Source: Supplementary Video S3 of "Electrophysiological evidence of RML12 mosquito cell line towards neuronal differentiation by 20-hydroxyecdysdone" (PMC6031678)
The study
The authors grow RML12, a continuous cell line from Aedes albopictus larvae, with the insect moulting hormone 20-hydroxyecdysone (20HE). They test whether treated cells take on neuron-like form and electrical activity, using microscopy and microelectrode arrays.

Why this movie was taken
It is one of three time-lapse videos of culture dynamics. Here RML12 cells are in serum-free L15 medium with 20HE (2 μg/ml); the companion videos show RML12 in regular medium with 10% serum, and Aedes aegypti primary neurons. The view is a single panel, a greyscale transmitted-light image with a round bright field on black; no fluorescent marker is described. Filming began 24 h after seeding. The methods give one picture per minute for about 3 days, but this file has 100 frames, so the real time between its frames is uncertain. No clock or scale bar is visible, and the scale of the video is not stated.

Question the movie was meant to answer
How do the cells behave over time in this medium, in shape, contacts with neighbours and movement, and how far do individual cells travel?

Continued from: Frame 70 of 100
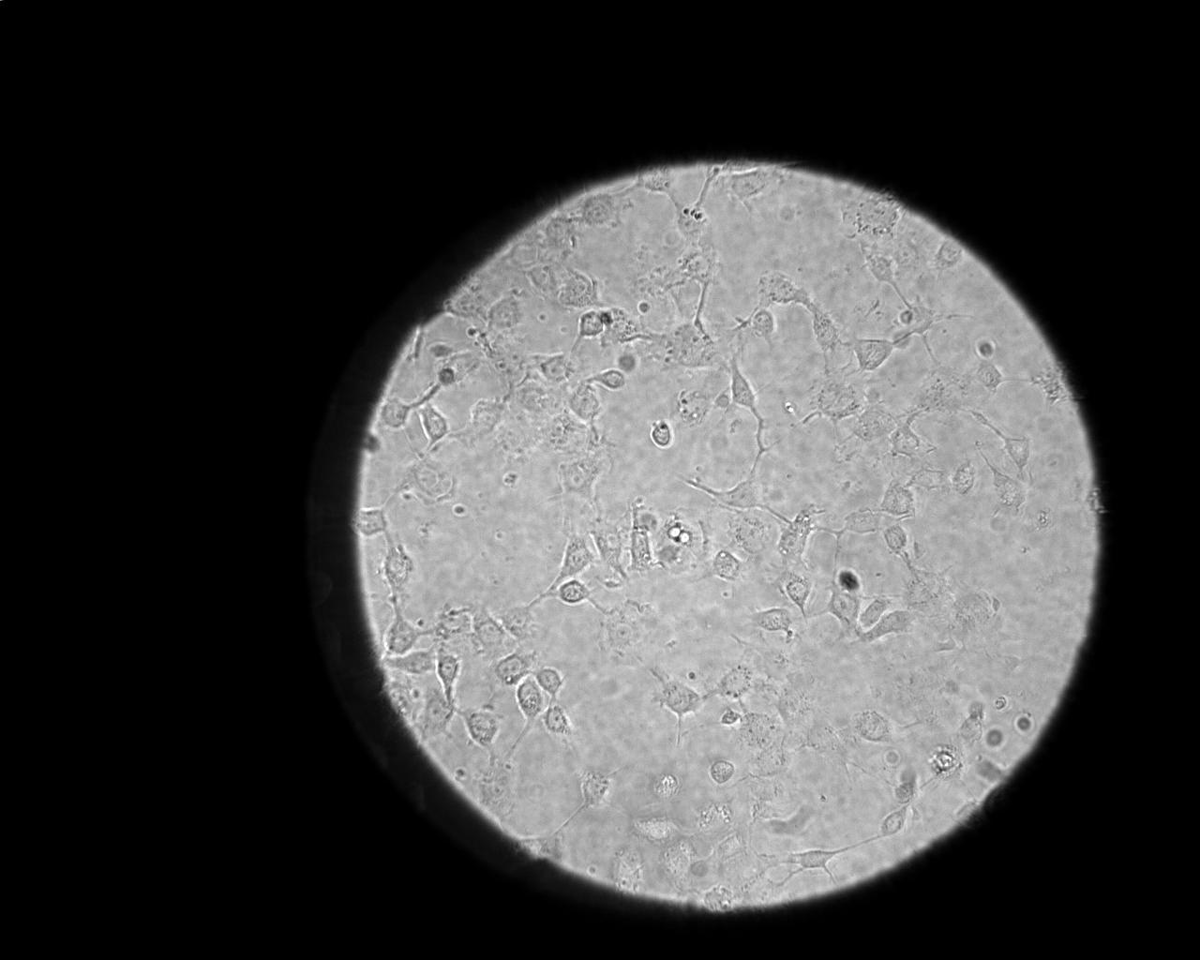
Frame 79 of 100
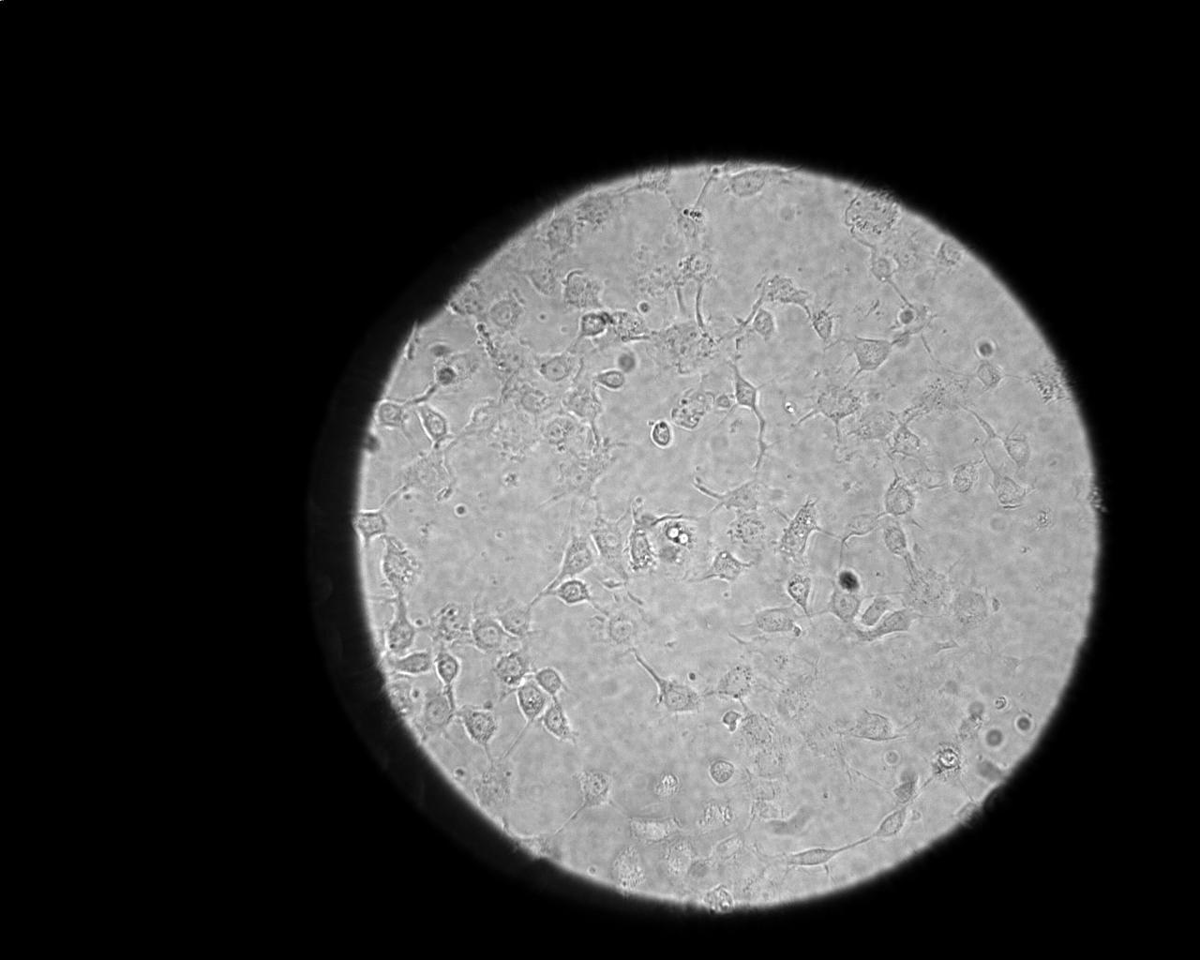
The cells are now shedding some of their longest-held contacts as well as short-lived ones, yet their bodies remain near their sites. The once-bipolar cell's downward arm first stretches into a long, thin thread, then fades in the second half of the interval, as if drawn out before it let go. Its process on the side away from its granular neighbour shortens at first, then lengthens and thickens. One arm now dominates, perhaps because actin and microtubules are concentrated there, but this does not identify an axon.

The slender cell's partner relaxes into a fainter, fan-like form with a shorter side arm. Its link to the granular cell persists through most of the interval, then is no longer clear, and by the end a gap opens between the shaft from above and the partner. At the three-way junction, the spindle's process and the downward thread merge into a smooth arch, while the bridge to the granular cell thins. Tension probably shifted as that side loosened.

The compact cell beside the one with bright inclusions becomes star-shaped late on, and the lower-right oval cell stretches out again. Exploration continues without progressive network stabilisation.

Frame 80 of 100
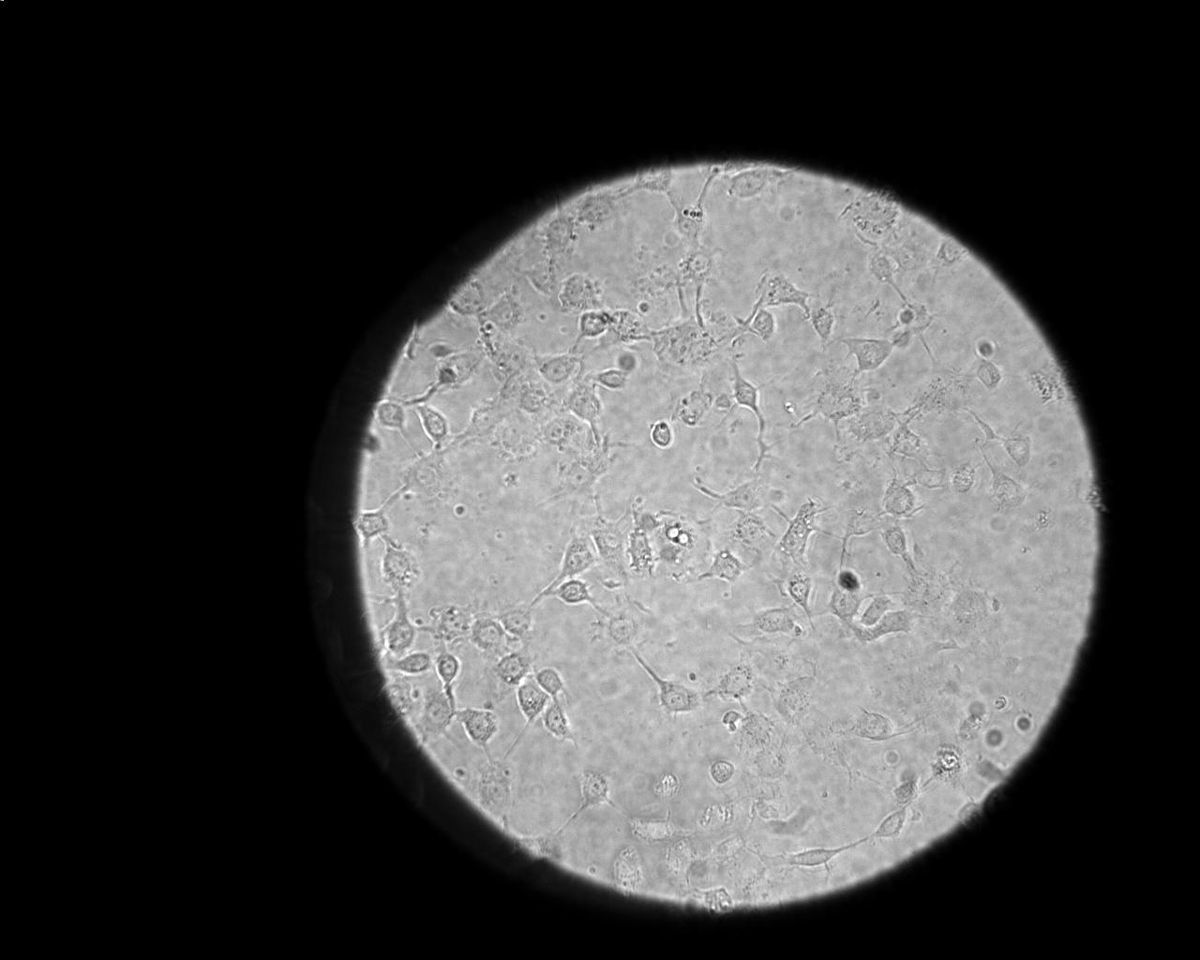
The cells recycle their edges again in a single step, and a spindle that helped form the three-way junction gives up its polarity without losing its attachments. Above the dark round body, that spindle flattens into a faint sheet, so the smooth arch disappears, yet its downward thread and the thin line to the granular cell remain. These attachments therefore outlast the body shape, presumably because adhesions at their far ends hold while tension in the body relaxes.

The cell with bright inclusions spreads a broad, ragged rim, and the dark arm lying above it is no longer distinct. In the lower centre, a diffuse flat cell condenses into a better-defined granular body, while a disc nearer the dense group sprouts short spikes, either filopodia or retraction fibres.

The once-bipolar cell keeps its dominant arm, now slimmer at the base, but loses a short spur beside it. The slender cell's shaft still shows no clear contact with its partner, and bodies stay in place.

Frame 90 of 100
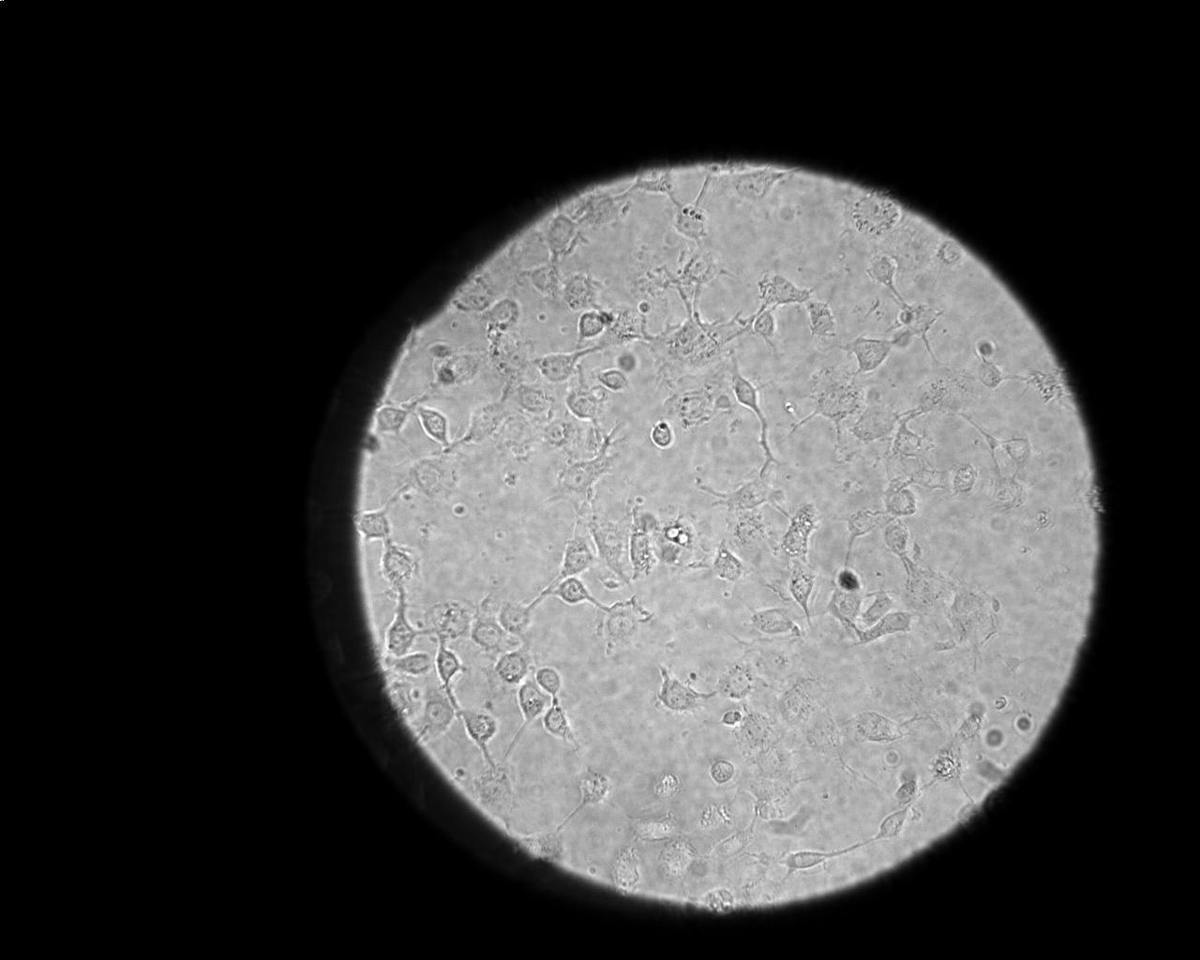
The cells reconnect at one long-lived site, though not securely, while dismantling their clearest example of polarity, so neither losing a link nor having a dominant arm is lasting here. Below the slender cell, contact returns almost at once: the partner's edge and side process form a curved strand continuous with the shaft for several frames. The partner then re-forms an angular body with a ragged upper edge, and by the end the shaft's tip again stands slightly clear of it. The shaft probably stayed anchored nearby, letting the partner touch it repeatedly.

The once-bipolar cell's dominant arm reaches the flat cell it points at, then withdraws within a few frames to a stub about a third as long, while the cell stays joined to its granular neighbour. That weakens any reading of the arm as an axon; loss of tip adhesion, or a response to touching the other cell, could explain it.

Nearby, that flat cell, a faint disc, condenses and throws up a dark, ruffled edge, and above it another flat cell draws out branching processes. The spindle above the dark round body regains a compact form over its downward thread but loses its thin line to the granular cell, so the three-way junction comes apart on that side. Near the right edge, a small cell now reaches its granular neighbour. Bodies scarcely travel.

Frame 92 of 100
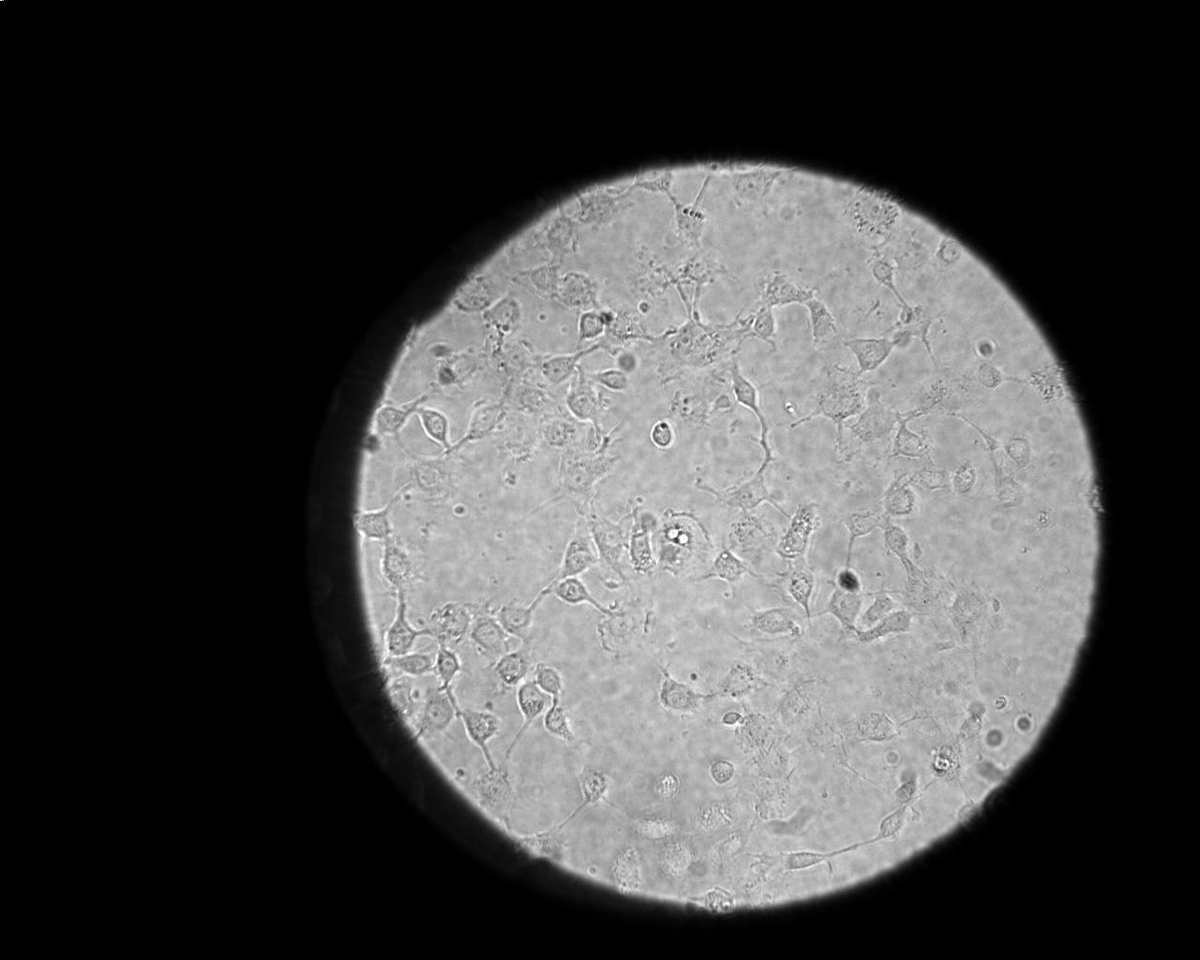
The flat cells keep cycling in opposite directions within the same few frames, so their spreading is not synchronised across the culture and probably depends on each cell's own adhesions. The cell with bright inclusions widens steadily from a compact body to a ragged rim, then to a rounded sheet with a sharp border, probably an advancing actin-rich edge. Over the same steps, the granular disc beside the round refractile cell becomes ragged and shrinks to a small, faint body. In the lower centre, the faint cell also pulls in, leaving a short strand, while its neighbour's process still reaches it.

In the upper centre, two neighbouring cells that were already touching tighten their contact into a smooth arch as the smaller one lengthens, consistent with tension on a shared contact. The slender cell's shaft closes the small gap and meets its partner's edge again, so this site is being re-used. Nearer the dense group, however, the angular cell that drew out branches flattens and fades. Bodies stay in place.

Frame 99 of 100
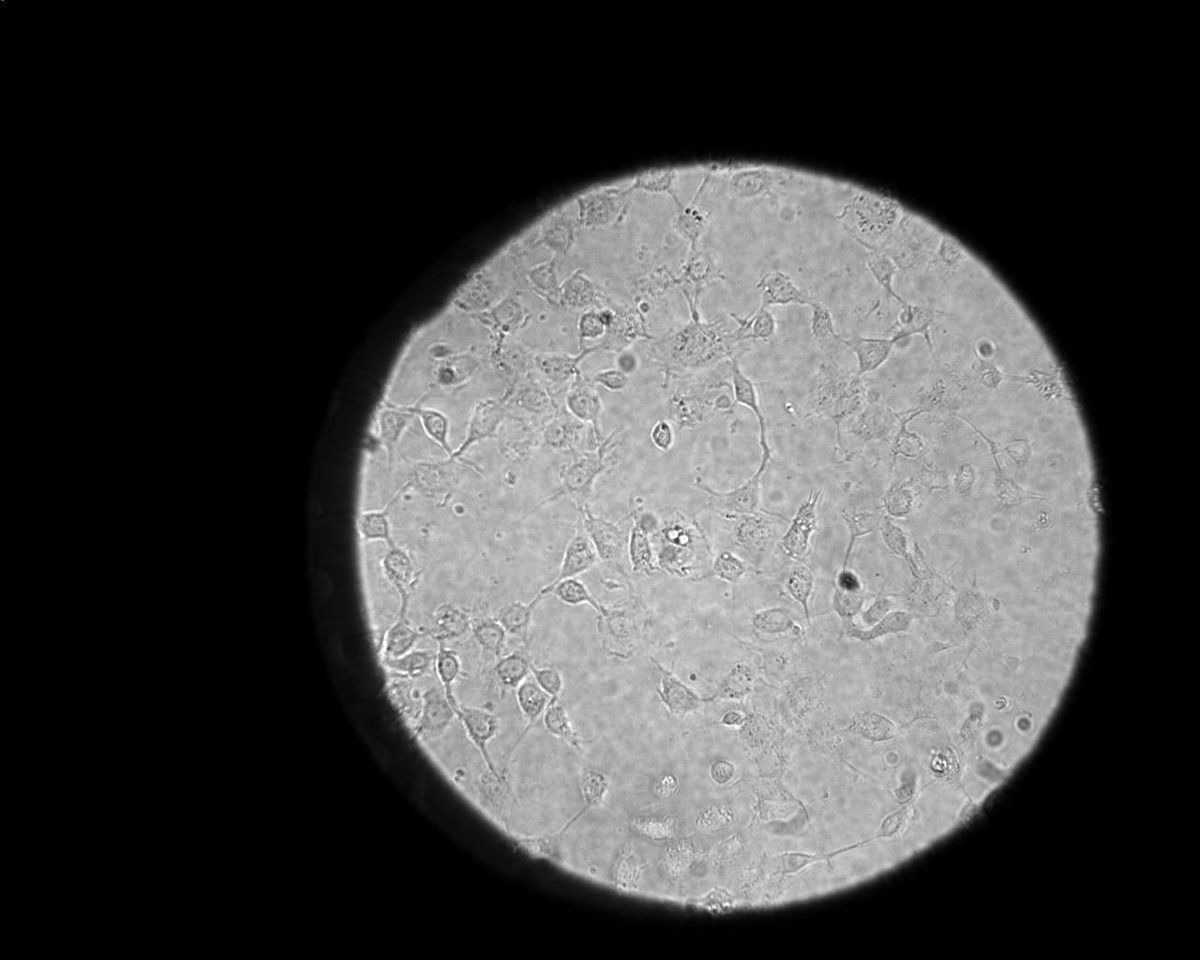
The flat cells keep exchanging arms for sheets, as they did at the start, so polarity is still being gained and lost cell by cell. The once-bipolar cell in the lower centre regrows an arm from its stub: short spikes appear early, and one lengthens over several frames toward the same flat neighbour it had reached before. The ragged cell to the right of the slender cell does the opposite. It gives up its long straight process around midway and spreads into a broad granular sheet, perhaps reusing membrane and actin from the arm. The angular cell below the slender cell's partner likewise loses its side arms and rounds off, while the oval granular cell nearby becomes angular and raises spiky extensions late on, either protrusions or fibres left by a retracting edge.

At the left edge, two cells meet tip to tip and fine processes radiate from their shared point as a neighbour flattens, so new links are still forming. In the lower centre, the faint cell re-spreads into a disc where its neighbour's process meets it. The slender cell's shaft runs on into its partner's edge as the partner flattens.

Bodies remain close to their starting sites. These cells therefore explore mainly through their margins and processes, without visible progress toward a stable neuronal form; without a matched comparison, the hormone's share cannot be judged.

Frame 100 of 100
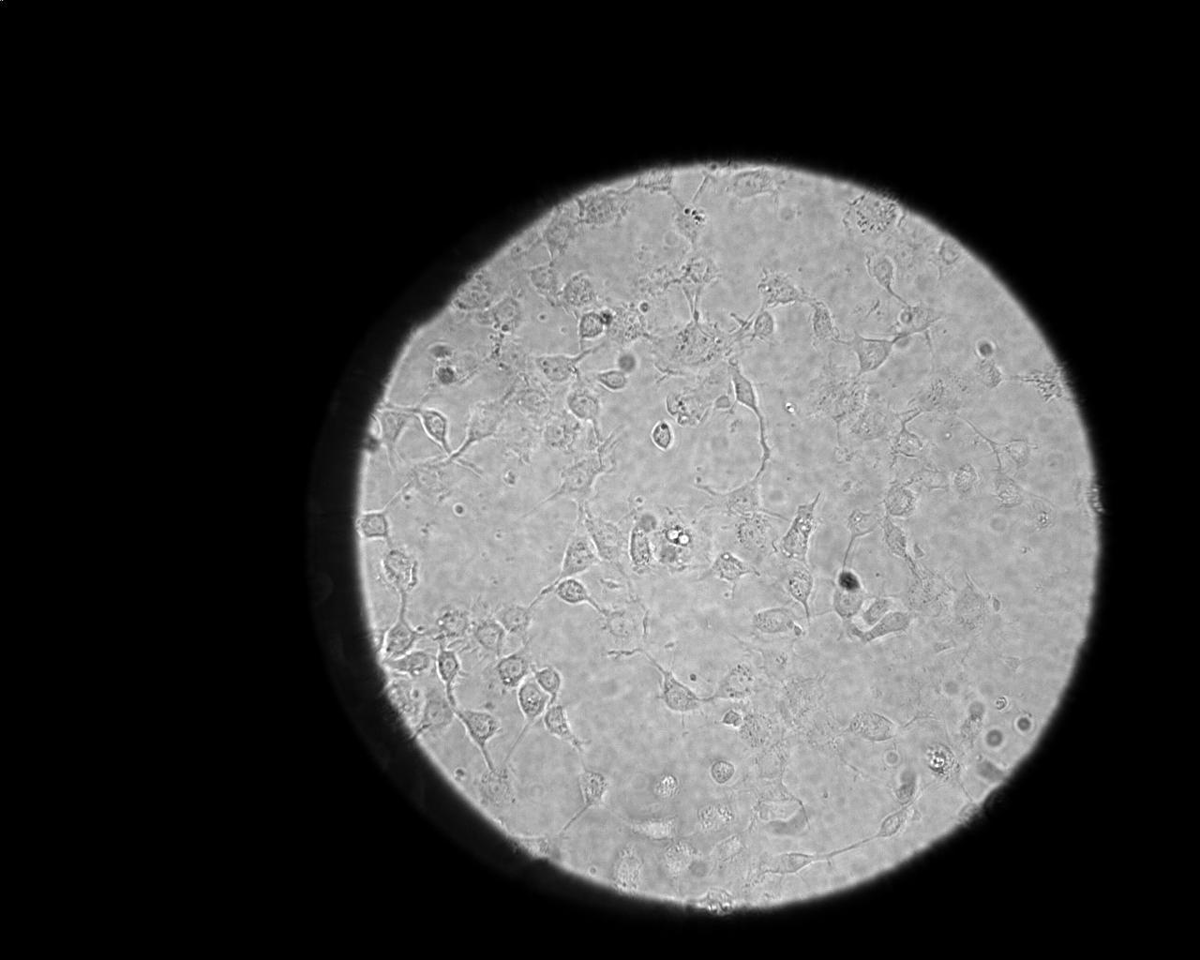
The once-bipolar cell in the lower centre completes the arm it had been regrowing, so the earlier withdrawal was reversible. The arm firms up and the body narrows behind it, while its tie to the granular neighbour holds. At its tip it meets the dark, curled edge of the flat cell it points at, the same cell its earlier arm had reached. This is therefore a renewed contact between two cells: what looks like a fork at the tip is mostly the neighbour's ruffled margin, and it should not be taken for a growth cone. Actin-driven protrusion along surviving adhesions or fibres would explain why the arm returns to the same place, but this is a guess.

Nearby margins turn over as before. The cell with bright inclusions draws in most of its broad sheet, and the compact cell to its right becomes star-shaped with a new sideways arm. Beside the round refractile cell, the ragged cell tightens into a sharply edged body.

The slender cell's shaft still reaches its partner and sweeps on along its upper edge, and bodies stay in place. The movie thus ends with polarity being rebuilt, not fixed, around persistent attachments.

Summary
RML12 cells behave here as a sparse, anchored network: margins and processes change constantly while cell bodies stay put. At frame 1, compact cells with tapering processes sit among flat, ragged cells. Contacts form and fail throughout, and flat cells collapse and re-spread within a few frames (29–30), probably through cycles of adhesion loss, actomyosin contraction and actin-driven spreading. One lower-central cell shows how reversible polarity is: it grows an arm opposite its granular neighbour three times (about frames 23–30, 40–84 and 93–100) and for a while adds a third arm (about 62–75). The second and third arms both reach the same flat cell, and the second withdraws within a few frames of touching it at 81–83. The central slender cell keeps its shaft throughout, but its contact with its partner opens at 79, returns at 81, is unclear again at 88–90 and is firm from 92. Polarity is gained and lost without visible progress toward a fixed neuronal form. Real durations are uncertain: 100 frames could span about 100 minutes at one per minute, or up to three days if subsampled.

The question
Shape and contacts are clear: cells alternate between flat sheets and tapered forms (29–30, 53–54, 68–70), and links form, break and often re-form (36–40, 60–67, 79–92). Movement is also clear: of 33 cell bodies followed, 31 ended within roughly an eighth of a body width of where they began. The two exceptions are the slender cell, whose body drew away from its partner by nearly half a body width by about frame 40 and came back by 67, its shaft bowing as it returned, and a spindle near the lower edge that slid about one body length along its own process. So cells travel very little and motility is local probing. Micrometres and speeds cannot be given, because scale and frame interval are unknown.

The companion videos give a rough comparison. In serum medium the RML12 culture is crowded and rearranges far more: over the same number of frames, local image patches keep a median correlation with their start of about 0.37, against 0.70 here. The primary neurons keep thick, long-lived processes, whereas many of the arms here turn over. Serum, hormone and density differ together, and the frame interval may too, so the hormone's own effect cannot be separated. Electrical activity is not visible.

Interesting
First, contacts return to the same places: the bridge above the dark body, the slender cell's partner, and the lower-central cell's arm onto the same flat cell. Surviving adhesions or retraction fibres may guide regrowth; in dividing cells, retraction fibres provide a memory of the earlier shape (PMC7614879). I am confident of the recurrence, not of the mechanism. Live adhesion and membrane markers, plus laser cutting of single processes, would test it.

Second, flat cells spread and collapse out of step with one another (29–30, 69–70, 90–99). This could be a cell-autonomous contractile cycle, or stress. In other cells, high RhoA activity precedes retraction and Rac1 rises before protrusion (PMC8942371). I am confident of the behaviour and unsure of the cause. Area traces with a viability dye, Rho and Rac reporters and myosin inhibition would separate these.

Third, I recognised no division, and the round refractile cell near the centre stays round to the end. In another mosquito line, C7-10, this hormone arrests the cycle in G1 (PMC9409236), so arrest is plausible, but serum loss or simply a short movie would look the same. Confidence is low. EdU labelling in a hormone-by-serum design, with death markers, would test it.

